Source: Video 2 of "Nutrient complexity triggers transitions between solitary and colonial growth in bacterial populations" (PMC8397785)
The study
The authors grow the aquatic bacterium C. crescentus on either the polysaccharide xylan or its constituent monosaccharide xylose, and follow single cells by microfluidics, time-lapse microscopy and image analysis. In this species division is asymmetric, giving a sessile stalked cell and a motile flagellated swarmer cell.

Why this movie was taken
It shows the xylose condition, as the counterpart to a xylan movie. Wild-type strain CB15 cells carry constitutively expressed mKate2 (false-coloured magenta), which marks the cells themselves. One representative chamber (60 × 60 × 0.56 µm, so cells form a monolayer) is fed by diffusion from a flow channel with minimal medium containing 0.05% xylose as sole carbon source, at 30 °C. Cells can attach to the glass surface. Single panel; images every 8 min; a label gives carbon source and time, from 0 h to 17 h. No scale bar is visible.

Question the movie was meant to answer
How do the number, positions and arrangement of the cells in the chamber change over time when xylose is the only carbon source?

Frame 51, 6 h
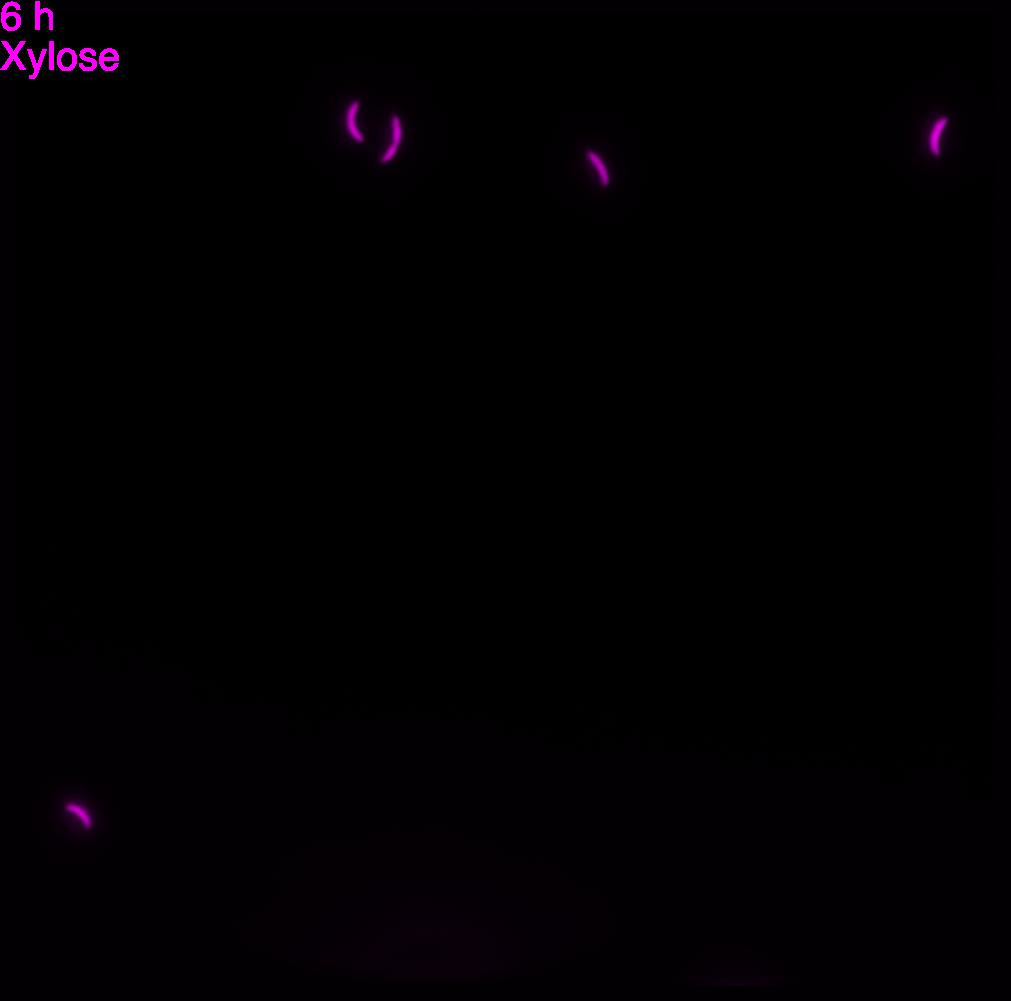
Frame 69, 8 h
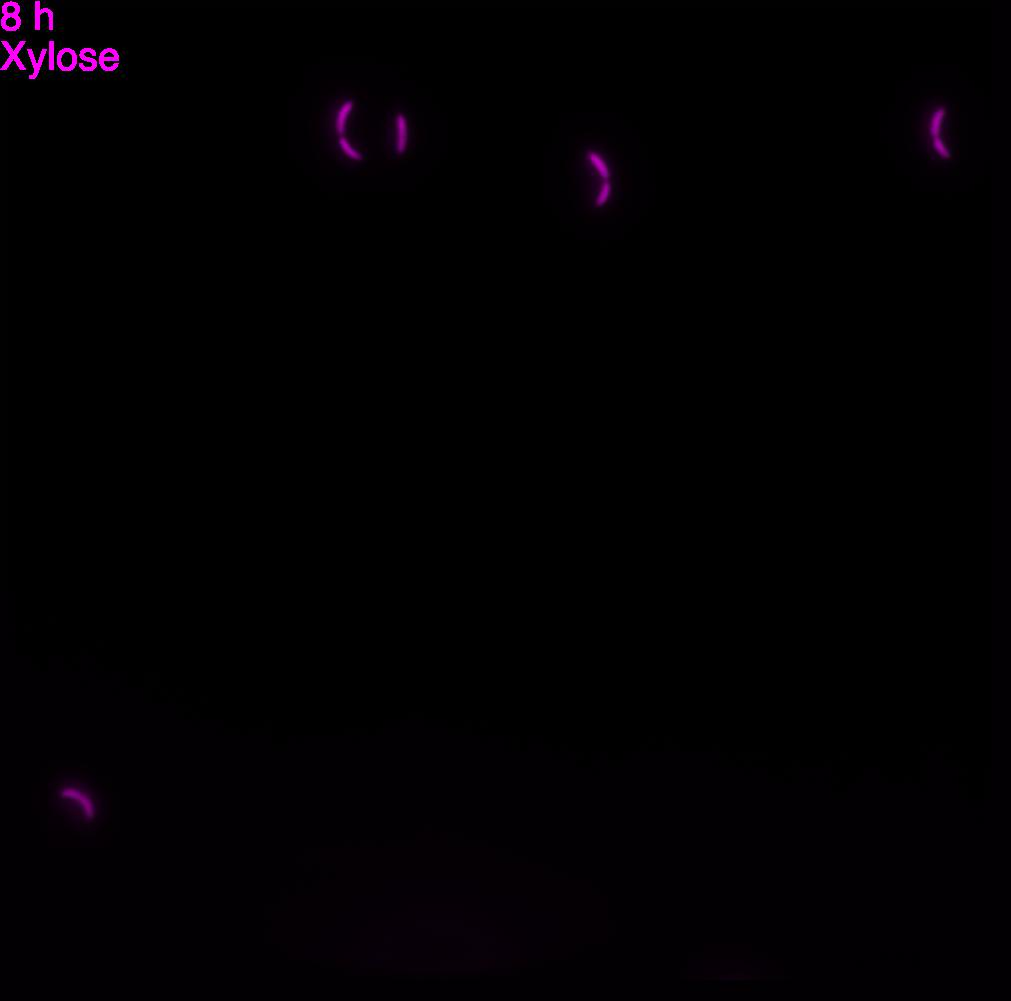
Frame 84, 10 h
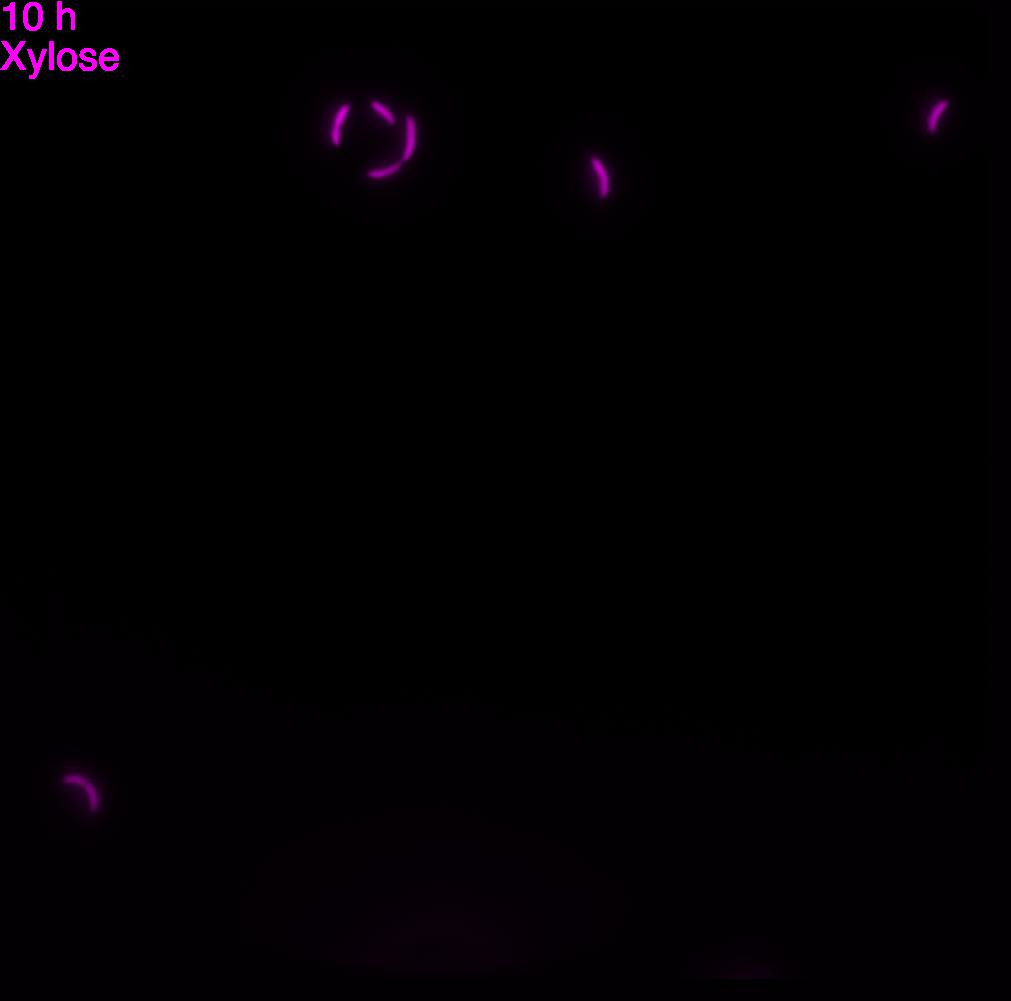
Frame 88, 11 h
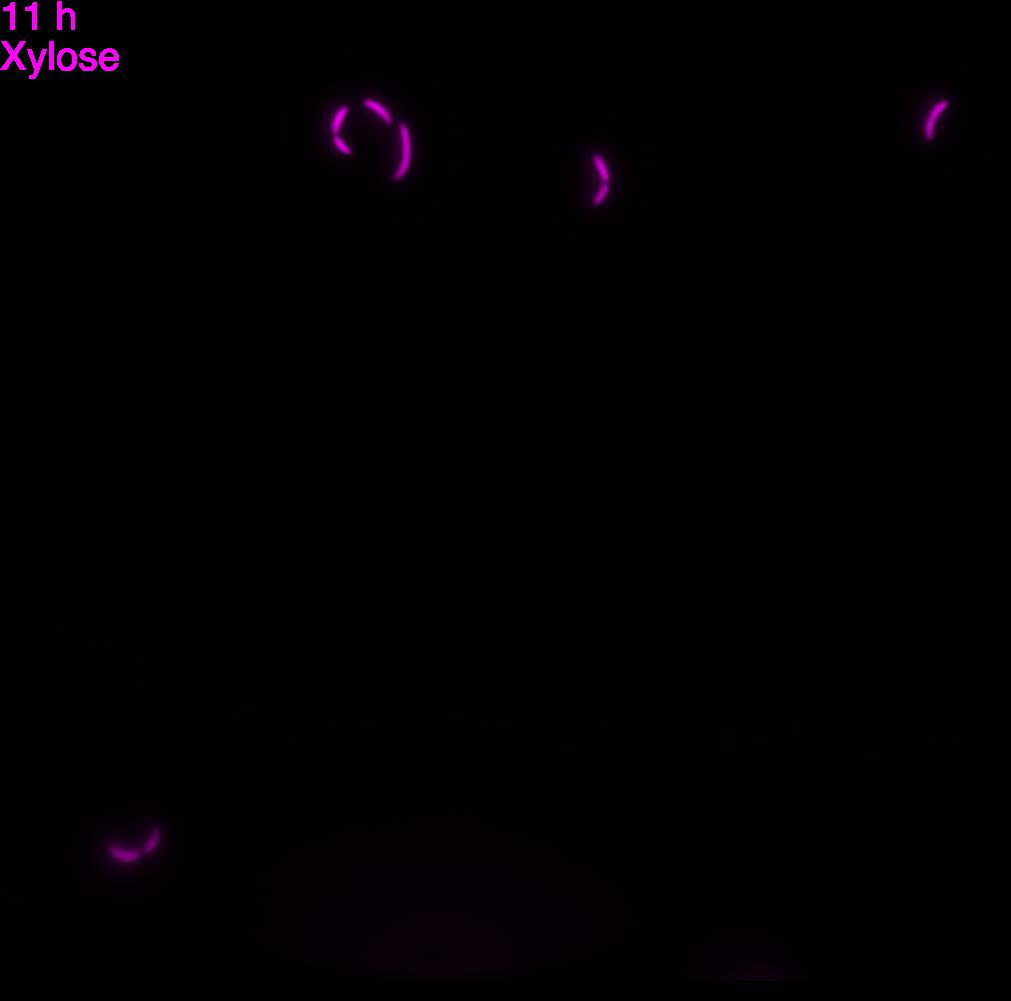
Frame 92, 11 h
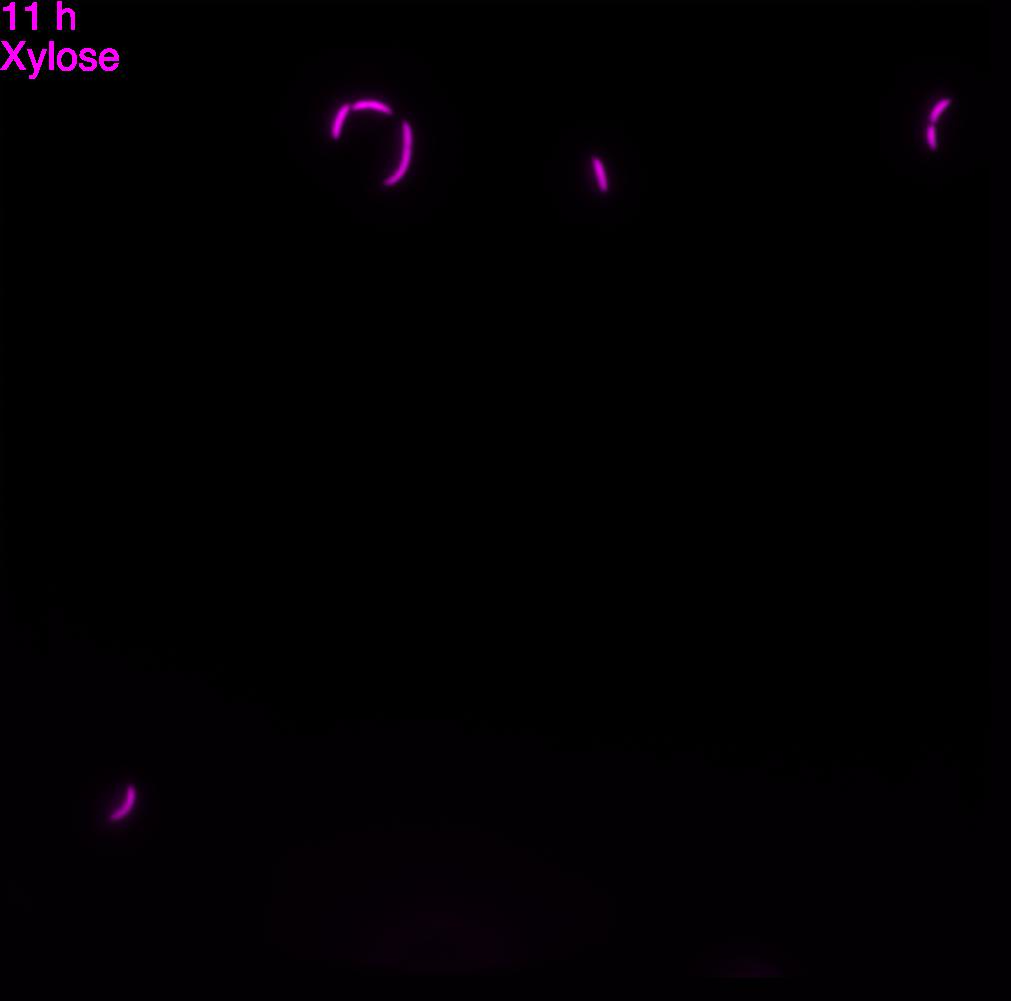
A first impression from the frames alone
Two separate attached lineages stay in near-synchrony for about eight consecutive divisions. The notes call the attached cells out of step, but these two repeatedly match. Both are long or constricted at frame 47 and short at 51. Both are short at 63, split at 69 and short at 71. Both are split at 88 and short at 91. Both are pinched at 98 and short at 102. Both are pinched or split at 110 and short at 114. Both are pinched at 118 and short at 121. Their releases near 131-133 are again close. Around frame 79 and late in the movie they differ by one to a few frames. They were not in phase at first, since their first divisions came well apart in the 2-4 h period, so they came into phase by about 6 h and then held. The nearer distant cell also matches at frames 51, 63 and 71, then slips out of phase by 11 h. Constriction is aligned as well as release, so a flow pulse that only removes finished daughters would not explain it. Two cells with similar mean cycles and low cycle noise could stay aligned by chance. A shared cue, such as fluctuating xylose or temperature, or a diffusible signal, is the more interesting guess, although the drift of the third cell argues against a chamber-wide cue.

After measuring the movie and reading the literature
Two distant cells divide in step, probably coincidence
In one chamber, one pair out of six long-tracked pairs of attached bacteria divided within 8 minutes of each other nine times in a row; regular but independent cell cycles are the likelier reason, though a weak link between these two cells cannot be ruled out.

The coincidence is real, in one pair. Each attached Caulobacter cell grows, pinches and sheds a daughter again and again, giving a series of division times. I scored all frames; an automatic detector confirmed C, D and E, while A was read by eye. From frame 50 on, the outer pair cell (A) and the near solitary cell (C) released daughters within one 8-min frame of each other in 9 of 9 divisions. Pinch onset agrees within three frames in the 7 readable cycles of 8, so flow merely removing finished daughters is not the reason.

What counts for a link comes first. In this pair, differences are corrected faster than in shuffled cycles (P = 0.036), and staying within one frame has P = 0.05 by shuffling, 0.01-0.02 by bootstrap. Finding such a pair somewhere among four long lineages has P of 0.01 to 0.10. The pair was chosen after watching, so I treat this as weak evidence.

What counts against is broader. A and C have the same mean cycle, 82 min, with 7-12% scatter, close to the 73 +/- 7 min known for attached Caulobacter (PMC4894450). Clocks like that stay aligned for a while once aligned: C compared with its own later cycles agrees as tightly as with A. A periodic cue would also make C regular, but no lineage keeps time better than its own shuffled cycles (3 of 3 tested). D matches at first, then drifts six frames; B, right beside A, matches A in 3 of 9. Over 15 pairs there are 30 coincidences against 27.5 +/- 6.0 by chance. A and C cycle lengths are uncorrelated (0.08), though eight cycles cannot exclude a moderate link (-0.66 to 0.74).

They came into phase during start-up, when all five founders grew slowly: A made one 24-frame cycle while C made 20 and 12. One accidental alignment is my inference.

Long-run repetition could not be tested in any of four other movies. In Video 12 (xylose), five isolated lineages show 5 of 29 coincidences against 4.5 expected (P = 0.45). Lineages there did slow together (3 of 3 measurable), so shared conditions can change cycle length.

The paper draws xylose lineage trees (Fig. 2e) and growth against cell number (Fig. 3b); I found no phase comparison. Supplement images could not be displayed.

Seen: one pair, nine matched divisions, no excess elsewhere. Untested: any signal, medium fluctuation or temperature record. Chance alignment of regular cycles is the most likely reading, about 85%; replicate chambers with ten or more cycles would decide.

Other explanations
1. Chamber-wide cue (xylose, temperature, flow): about 6%. For: constriction is aligned; A, C and D all release at 50-51; in Video 12 all 3 lineages with measurable later cycles slowed together (13-16 to 19-25 frames). Against: in this chamber D drifts 6 frames, B and E run at other phases, coincidences are at chance in both movies. No direct record of xylose or temperature exists, so untested directly.
2. Diffusible signal or pairwise coupling of A and C: about 5%. For: excess correction P = 0.036, bounded difference. Against: B, right beside A, matches A within one frame in only 3 of 9 A releases; 0 of 2 other pairs tested show correction. Replicate pairs with 8 or more cycles are needed and are not available.
3. Flow pulse removing ready daughters: about 2%. Against: constriction is aligned in 7 of 7 readable cycles within 3 frames; other lineages release in other frames.
4. Scoring/display artefact: about 2%. A was scored by eye, and frames 48-69 are dim or defocused; but length drops are large and the result survives one-frame errors at the two-frame level.

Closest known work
PMC4894450 (opened, passages): nearest. 260 attached C. crescentus cells, 9672 generations in flow at 31 C, mean division time 73 +/- 7 min, about 10% scatter. Same: attached cells, serial divisions, narrow cycle-time distribution like A, C and D here (82-85 min, 7-12%). Differs: complex medium, 1 frame/min, and no phase comparison between cells in the passages read. Left as new: only this one nine-division coincidence.
PMC11263699 (opened, passages): theory; narrow doubling-time distribution gives quasi-synchronous replication without coupling (E. coli CV 0.1-0.3). Same principle, but for related individuals.
PMC11474046 (abstract opening only): swarmer and stalked daughters can grow differently; bears on start-up, not synchrony.
PMC4234605 and PMC3018171 could not be opened and are not relied on.

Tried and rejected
Shared growth rhythm: C, D and E share a start-up rise but no later common pattern. Chamber order parameter 0.25-0.59 with 5-6 lineages, no rise. Automatic pinch scoring of A fails in parts of frames 91-110 where it touches a neighbour. Fixed-offset persistence (range 2 frames or less): 16% of A/C shuffles, 35% of two C-like cells. Corrected from my first draft: I had called A's long early cycle the product of a very short cell, which the measurement does not single out; said all four later Video 12 cycles lengthened, whereas it is 3 of 3 measurable with one unfinished; and treated C-against-itself as excluding a cue, which it does not for a periodic cue.

